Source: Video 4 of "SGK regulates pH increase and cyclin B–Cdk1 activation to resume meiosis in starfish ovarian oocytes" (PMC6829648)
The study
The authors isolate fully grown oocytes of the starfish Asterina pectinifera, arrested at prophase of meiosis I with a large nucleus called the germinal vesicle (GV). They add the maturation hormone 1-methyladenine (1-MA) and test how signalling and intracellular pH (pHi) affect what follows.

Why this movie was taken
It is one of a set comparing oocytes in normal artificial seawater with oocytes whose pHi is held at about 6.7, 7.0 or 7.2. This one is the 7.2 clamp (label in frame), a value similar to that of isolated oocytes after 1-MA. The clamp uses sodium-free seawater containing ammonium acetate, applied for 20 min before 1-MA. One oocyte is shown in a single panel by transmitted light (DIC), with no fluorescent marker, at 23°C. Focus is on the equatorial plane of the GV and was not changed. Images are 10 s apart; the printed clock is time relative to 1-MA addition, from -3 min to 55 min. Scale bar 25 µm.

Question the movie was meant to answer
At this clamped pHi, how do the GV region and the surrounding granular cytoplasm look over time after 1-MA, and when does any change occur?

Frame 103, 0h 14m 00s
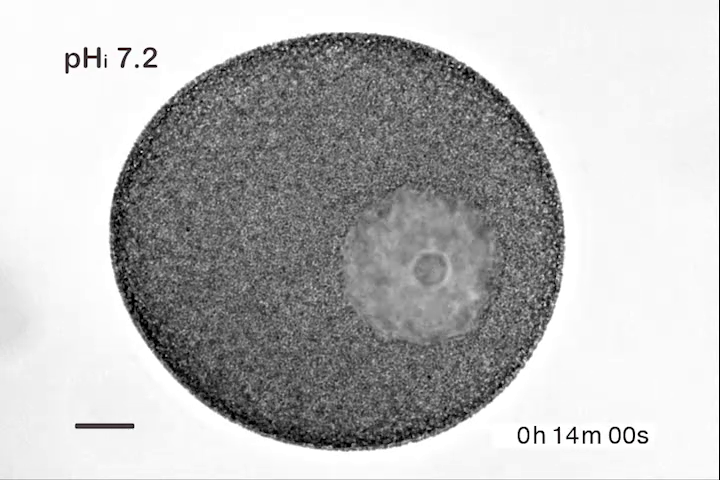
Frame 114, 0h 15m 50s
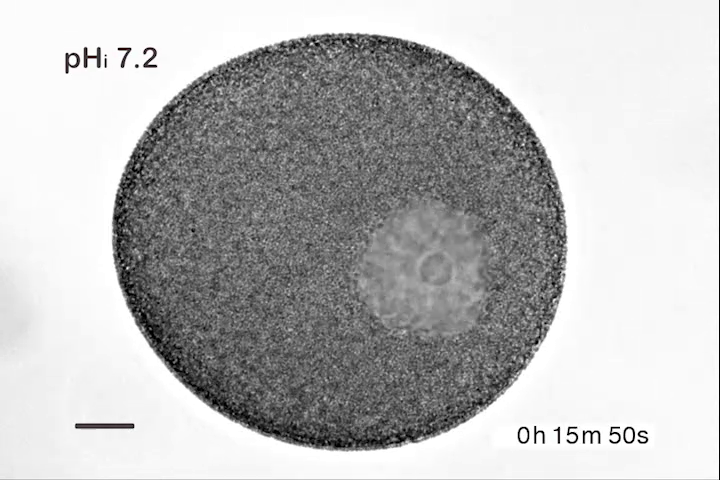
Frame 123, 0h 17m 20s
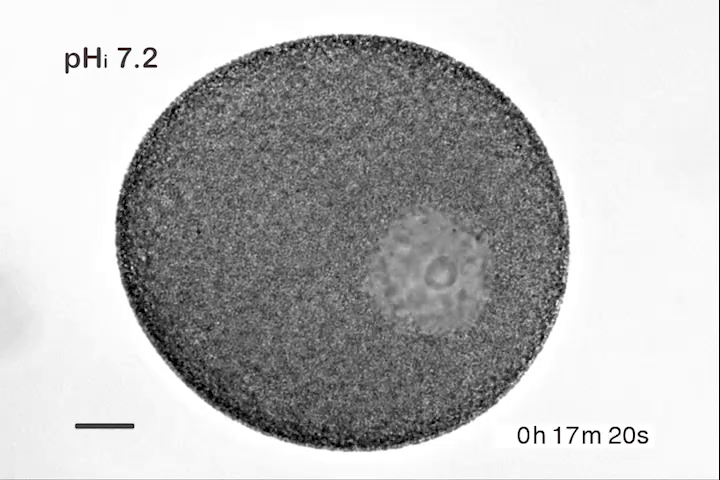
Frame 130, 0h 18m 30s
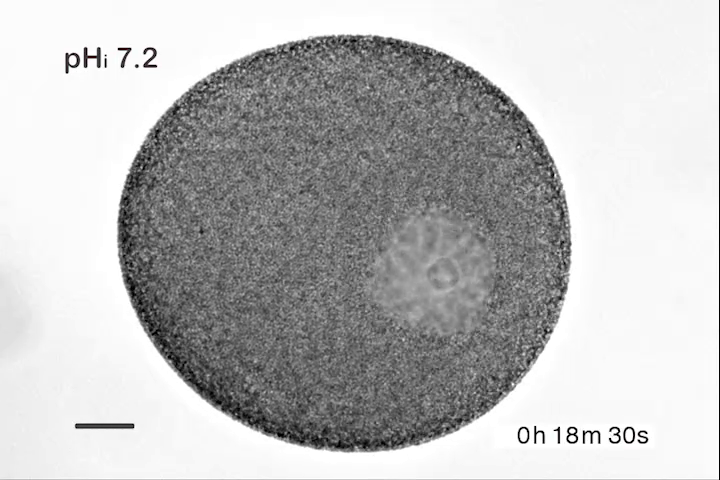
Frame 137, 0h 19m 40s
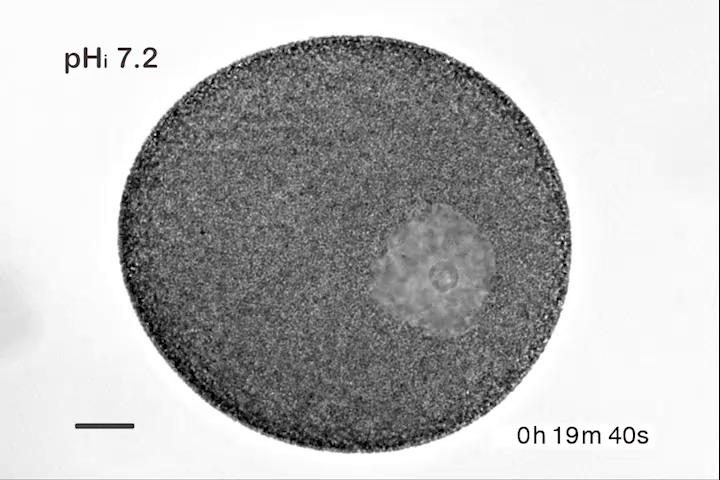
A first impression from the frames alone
Exposed nucleoplasm shrinks in two phases separated by a pause. Seen: the clear region falls from about 74 µm to 66 µm at 14 min, 55-60 µm at 15 min 50 s and 51-53 µm at 18 min 30 s. It then stays near that size until about 22 min before slow shrinkage resumes. Granules just outside drift inward more slowly than the border moves. Inference: if the region is roughly spherical, its volume falls by well over half within about 5 min, with no matching change in cell outline. Nuclear fluid is therefore probably displaced outward between granules while a cohesive remnant is left. Active actin contraction that squeezes out fluid and then stalls, or a soluble outer fraction leaving a gel core, would both give a pause. In other starfish work a contractile actin network acts about 2-8 min after breakdown, overlapping the fast phase.

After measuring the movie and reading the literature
Broken-down egg nucleus shrinks, pauses, shrinks again
In one starfish oocyte held at internal pH 7.2, the clear contents of the broken-down nucleus shrink to about 0.73 of their diameter in 4-5 minutes while nearby granules move inward, stop for about 4 minutes, and then shrink again with almost no inward granule movement.

Causes were not tested: these are unmarked single-plane movies of one oocyte per condition.

In the pH 7.2 oocyte, the clear contents of the broken-down nucleus shrink from 69 to 51 µm between about 13.3 and 18 min after hormone, stay at 50-51 µm until about 22 min, and then shrink again. Six segmentation settings and a second border-finding method agree. The first reader's observation is confirmed. If the region is spherical, about 62% of its volume is lost in the fast phase. Its brightness advantage over the cytoplasm, an uncalibrated measure of depth, falls roughly with diameter, so simple elongation along the viewing axis is unlikely.

Granules around the nucleus move inward during the fast phase. How closely they follow the border is uncertain. Averaged over all angles they reach 0.3-0.6 of border speed; in a sector away from the cortex they reach about 0.8, but that value is probably raised by sideways movement of the nucleus. The lower values fall short of the roughly 0.8 expected beside a shrinking sphere, so some granules probably enter, or are diluted, during collapse. The later contrast is firmer: after the pause the border retreats at about 1 µm/min while granules move only 0.16-0.17 µm/min in both measurements.

Fast shrinkage followed by slowing occurs in 3 of 3 other movies, but the pause does not generalise. Seawater slows gradually without stopping, and its late granules still move at 0.65 of border speed. The pH 7.0 oocyte slows gradually. The pH 6.7 oocyte nearly halts, but refocusing shifts its apparent size, and its flow in the fast phase is inconsistent. All four collapse to about 0.67-0.77 of starting diameter.

The best explanation, about 60% likely for the pH 7.2 oocyte, is nuclear collapse with partial granule entry, then penetration of a cohesive remnant. Collapse is already described in starfish, including with the actin shell inhibited. Published actin-network contraction, 2-8 min after breakdown, covers most of the pause, which counts against it as the only driver but does not exclude a contribution.

The source paper describes one granule invasion, slower at low pH, with selected frames and end-point stacks. I found no size curve, pause or flow measurement there. What remains new is modest: the time course, the pause in this oocyte and the change in granule flow. Repeats with z-stacks, dextrans and labelled actin are needed.

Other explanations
A. Contraction of the nuclear F-actin network drives the fast phase, then stalls (about 20%). For: a meshwork is present at all pH values 5 min after breakdown (Fig. 6). Against: published contraction runs about 2-8 min after breakdown, here about 15-21 min, which overlaps the end of the fast phase but also most of the pause; collapse persists without the F-actin shell, though that does not test the later meshwork.
B. A soluble fraction escapes and leaves a gel core (about 40% as the cause of the stall; compatible with the best explanation). For: sharp border and smooth texture in the pause. Against: no measurement separates nuclear phases.
C. One continuous invasion at a varying rate (about 20%). For: partial granule lag already in the fast phase; no pause in 2 of 4 oocytes. Against: the relation of flow to border changes strongly after the pause at pH 7.2.
D. Depth elongation without volume loss (about 5%). Against: brightness contrast falls with diameter, an uncalibrated proxy.
E. Segmentation or focus artefact at pH 7.2 (under 5%). Against: two methods and six settings agree. Focus is a real confound at pH 6.7.
F. Release of nuclear osmotic or elastic tension as the driver of collapse: untested.

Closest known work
PMC7028370 (opened) is nearest: starfish nuclear volume collapses at breakdown and the envelope ruffles, even with the F-actin shell inhibited. Same: fast collapse. Left as new: its time course, the pause at pH 7.2 and the change in granule flow after it.
PMC5788506 (opened): mentions envelope collapse at the onset of actin-network contraction, and a labelled network contracting inside a boundary of envelope remnants. Differs: measures chromosomes and actin, not the granule border.
PMC6080919 (opened): actin- then microtubule-driven chromosome transport; no border measurement in passages read.
PMC6829648 (source, opened): granule invasion and its pH sensitivity.
PMC13258745 (abstract opening only): perinuclear actomyosin contraction after breakdown in human cells.

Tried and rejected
Withdrawn on re-check: 'granules move at 0.8 of border speed, so their lag is geometry'. That came from the sector measurement, which is open to translation bias: seawater granules appear to drift at +0.4 to +0.6 µm/min before breakdown with a still border. The all-angle version gives 0.3-0.6, though its outer windows partly cross the near cortex. A translation-corrected all-angle flow for every movie was not run.
Also against: pH 6.7 first fast window shows no inward flow (+0.19±0.16 vs border -1.70), and the second shows uniform -1.8 to -2.1 to 15 µm, which looks like bulk movement. pH 7.0 fast windows are -1.05 vs -1.35 and -0.65 vs -0.95, with little fall-off; the earliest pH 7.0 border speed is unusable because the mask is noisy. The slowdown is gradual in seawater (-4.7, -3.2, -2.2 µm/min) and pH 7.0, not abrupt. pH 6.7 diameter jumps at refocusing.
Combined segmentation gave no printed output. The ray fit fails on the large intact nucleus and after fading. Depth elongation was disfavoured by contrast. Unchanged cell outline is weak evidence: displaced volume is about 3% of the cell and stays inside it.

